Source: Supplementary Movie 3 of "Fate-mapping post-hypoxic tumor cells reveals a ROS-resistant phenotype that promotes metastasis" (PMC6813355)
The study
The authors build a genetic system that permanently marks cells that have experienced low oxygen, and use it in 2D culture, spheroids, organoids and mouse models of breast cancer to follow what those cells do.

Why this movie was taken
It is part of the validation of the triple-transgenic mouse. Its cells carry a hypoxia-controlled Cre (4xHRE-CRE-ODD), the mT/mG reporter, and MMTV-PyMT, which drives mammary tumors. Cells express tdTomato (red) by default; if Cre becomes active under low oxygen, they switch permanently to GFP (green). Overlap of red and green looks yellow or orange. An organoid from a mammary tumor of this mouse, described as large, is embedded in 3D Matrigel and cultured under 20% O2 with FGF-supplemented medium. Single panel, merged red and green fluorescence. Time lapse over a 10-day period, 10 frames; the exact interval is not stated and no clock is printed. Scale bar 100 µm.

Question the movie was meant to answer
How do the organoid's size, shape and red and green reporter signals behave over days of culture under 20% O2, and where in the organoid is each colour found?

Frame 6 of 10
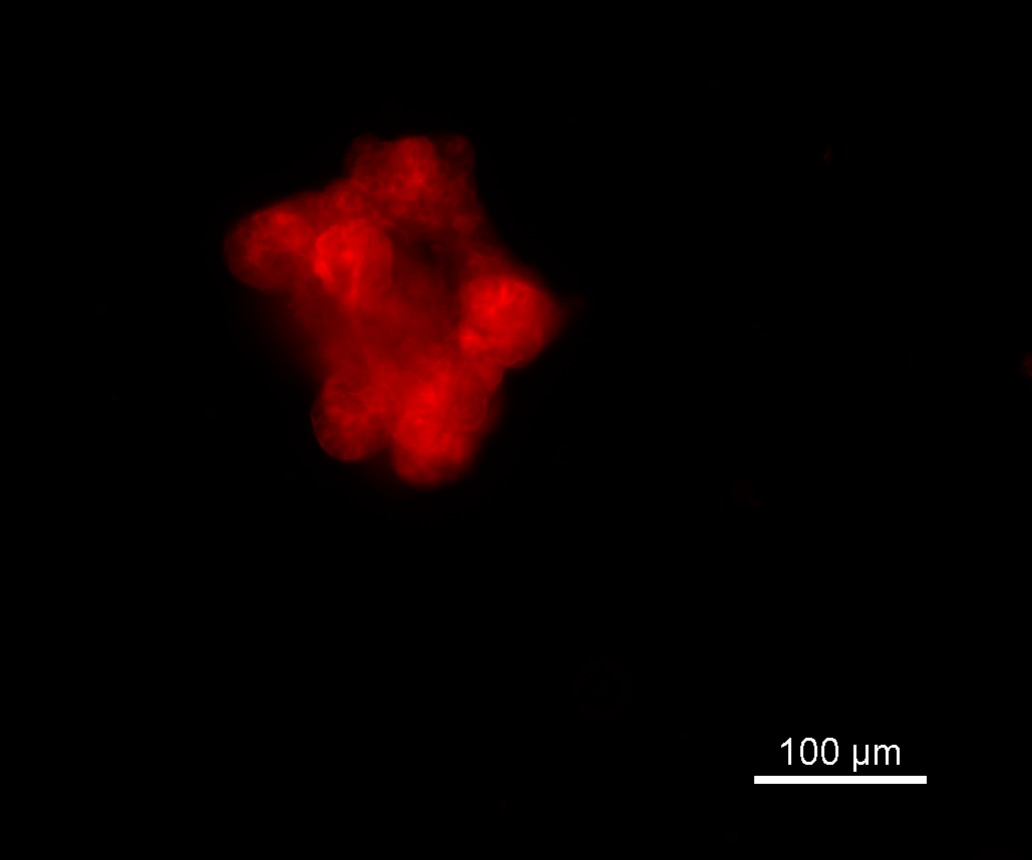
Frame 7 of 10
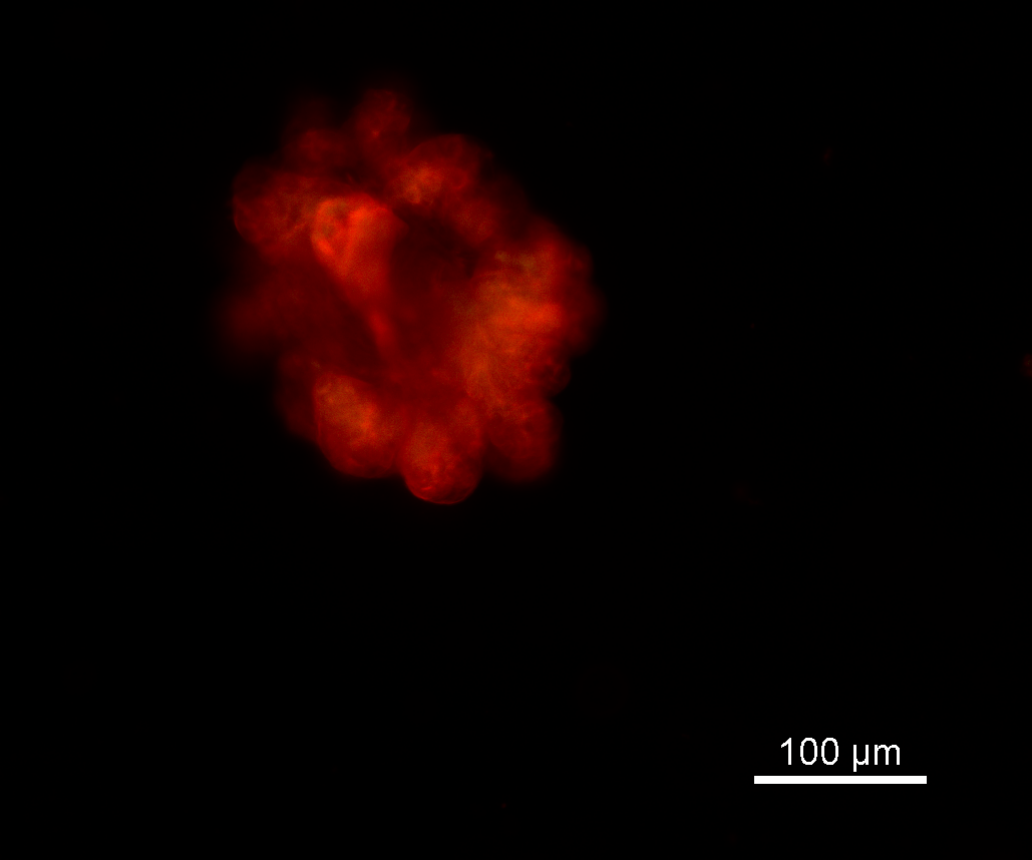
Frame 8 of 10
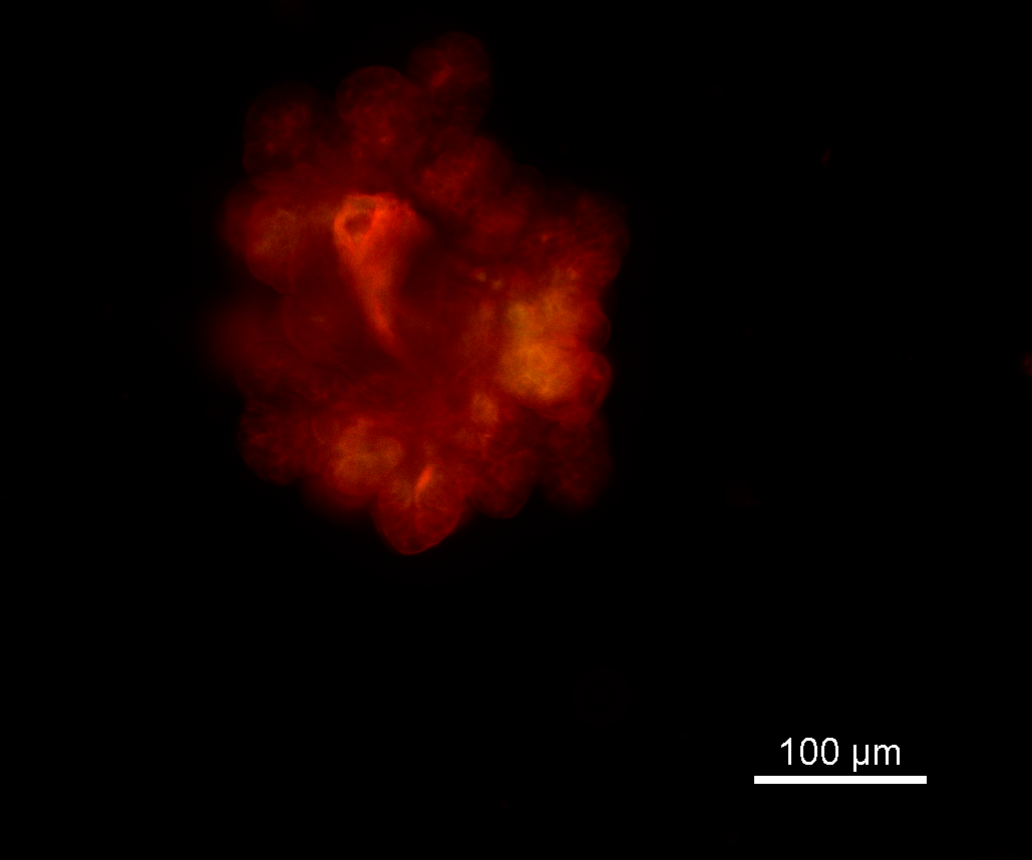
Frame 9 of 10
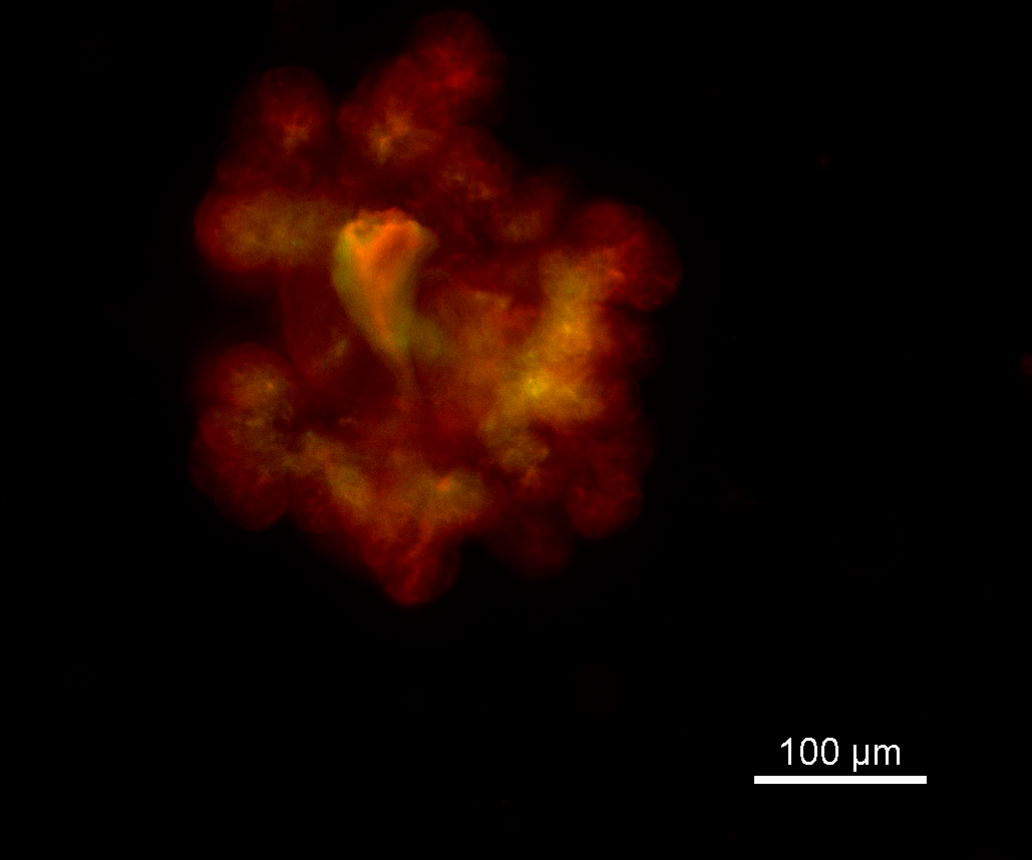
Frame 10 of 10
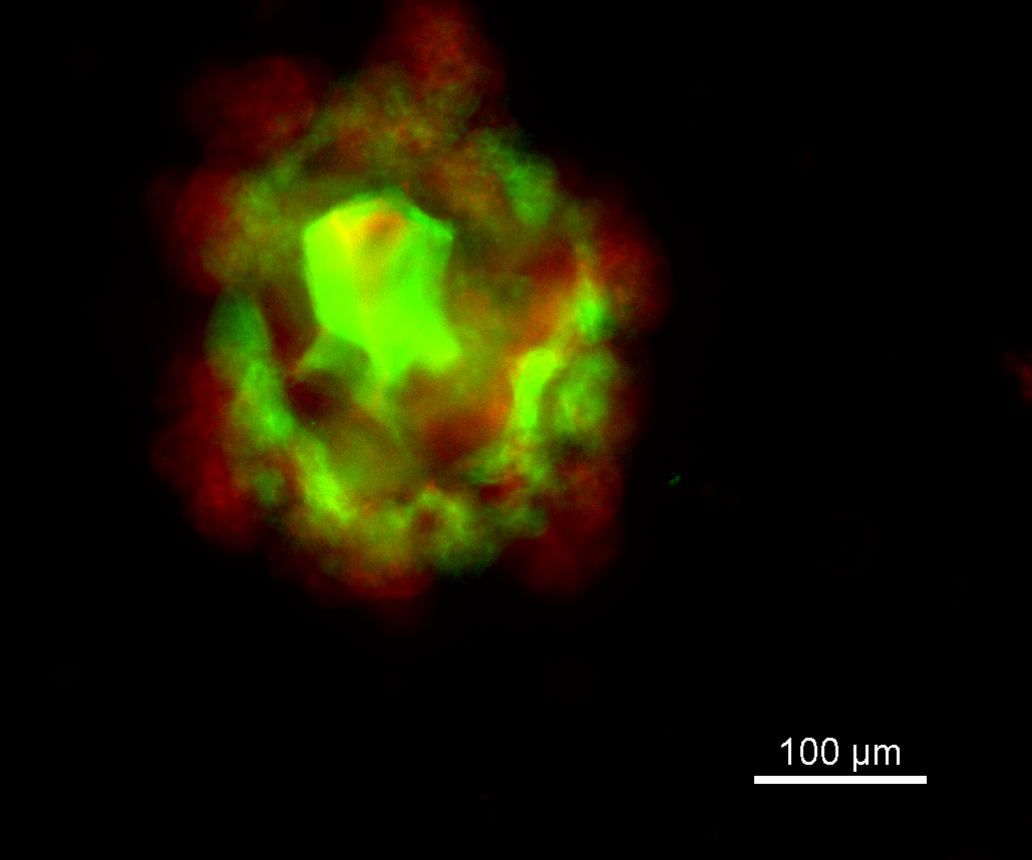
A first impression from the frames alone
A lasting stalked structure acquires GFP-rich flanks and becomes an angular, sheet-like mass unlike any bud. Frames show a tapered tdTomato-bright structure in frames 7-9, with greener flanks and a faint patch beside its base in frame 9. In frame 10 a smooth GFP-dominated mass about 90 by 100 µm, with straight edges, sharp corners and tapering arms, surrounds the same tdTomato core. The ring cells look granular and rounded by comparison. Straight edges and pointed arms are typical of tissue under tension or anchored at points. Inference: this could be a switched epithelial sheet stretched between lobes, stromal or mesenchymal-like cells carried over from the tumor (mT/mG would label them too), or cells that have reached the dish floor and spread in two dimensions, where oxygen supply beneath tissue would also be poor. Dying-cell autofluorescence and display saturation could exaggerate its brightness.

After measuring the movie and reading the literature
Smooth, pointed green body inside a tumor organoid
Inside one cultured mouse breast-tumor organoid, a tapered red structure lasts at least four daily frames, and in the last frame alone it sits within a pointed, bright green body unlike the round buds around it; what that body is made of cannot be told from the movie.

What decides the cause, depth and cell markers, is missing from this movie, so the cause stays open. What follows concerns one organoid, and the angular body one frame of it.

The organoid grows from a small cluster to a large budded body. Its buds are mostly round with a net of cell outlines in red. A tapered tdTomato-bright piece sits off-centre in four of four frames 7-10, about 70-100 µm long, and a looped structure in frames 5-6 is probably its beginning. Persistence is the firmest part of the finding.

In frame 9 the piece has green flanks and a faint patch at its base. In frame 10 it lies in a bright green body with corners and pointed arms. Three of five edges bow inward by 9-11 µm, one by 4 µm, and the top bulges outward by 20 µm, so 'straight edges' is not right. Once brightness is allowed for, its edges are no steeper than those of other green areas, and its solidity is ordinary. Almost half the body is saturated. Unsaturated green is smoother there than in the ring, but red texture does not separate the two. The shape is unusual to the eye, with weaker numbers behind it than the first reader implied.

The brightening is local. My first test chose the mask from bright frame-10 pixels and was circular. With masks drawn in frame 9, dim pixels around the structure reached a median of 205-232 against 63-64 elsewhere, in three of three alignments. Uniform display gain cannot do that; a change of focal plane could. The left flank has its own tdTomato, the right flank none above its surroundings. Since tdTomato should last days after switching (established knowledge), the right flank may be tissue that switched earlier, out-of-focus tissue, or autofluorescent material.

The paper reports central GFP in larger organoids and oxygen falling to 1.7% in the gel, so green in the centre is ordinary. Supplementary Fig. 4a prints this same organoid and body without remark. None of four other 20% O2 organoids in stills shows an angular body, and the other movies use different cells.

Tissue held at points is the leading reading at about 45%, by analogy with organoids that attach to the dish or contractile fibroblasts. Focus change, dead material and display share the rest. New here is only the remark on shape, in one case.

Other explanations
The living-tissue 45% divides into: switched tumor epithelium stretched between lobes (about 18 points; organoid area doubled, 34,100 to 68,900 µm² in frames 7-10; no direct test); cells that reached the dish floor (about 15; mammary tumor organoids exposed to the dish collapsed and grew spokewise; against: the body stays inside the organoid outline); carried-over stroma (about 12; digestion and short spins, a check, could leave some; contractile fibroblasts loop around mammary buds; against: no marker).
Other rivals:
1. Focus-plane change or overlap of out-of-focus green tissue (25%). For: right flank has no red of its own, relative edge steepness is ordinary, red focus proxy fell slightly, single frame. Against: red structure stays recognisable at the same place with a similar form.
2. Dead, compacted or keratin-like material with green autofluorescence (20%). For: smooth unsaturated green, no cell net by eye, red-poor right flank. Against: the core keeps bright membrane tdTomato for four frames; no marker settles it.
3. Display gain, saturation or other (10%). For: 49% saturated, green rose almost everywhere. Against as sole cause: frame-9-chosen masks.

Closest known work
Nearest: PMC6813355 (opened; the source), which prints this organoid and reports central GFP; only the remark on shape is left as new.
PMC8564453 (opened, passages): mouse mammary tumor organoids attached to the dish collapsed after about a day and grew spokewise. Same: attachment alters tumor organoid shape. Differs: alginate, outward growth, no hypoxia reporter.
PMC10805323 (opened, passages): contractile fibroblasts form loops at mammary bud necks. Same: contractile non-bud element. Differs: fibroblasts added, loops outside, no angular body.
PMC7406318 (opened; searched 'spheroid' and 'organoid', no match): hypoxia lineage tracer in tumor cells.
PMC9832972 (abstract only): contractile surfaces shape growing microtissues.

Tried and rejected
Circular matched-pixel test (mask chosen on the outcome), replaced by frame-9-chosen masks; a check repeated it with three alignments but kept the same flaw. Edge sharpness and solidity as distinguishing marks: both failed. Red texture as a smoothness test: failed. Segmentation in frames 5-6: merged with lobes. Corners at thresholds 180 and 210: distorted by the core notch. Other movies as controls: different cells. Green history before frame 8: weak and clipped to zero in frame 6, not interpreted.

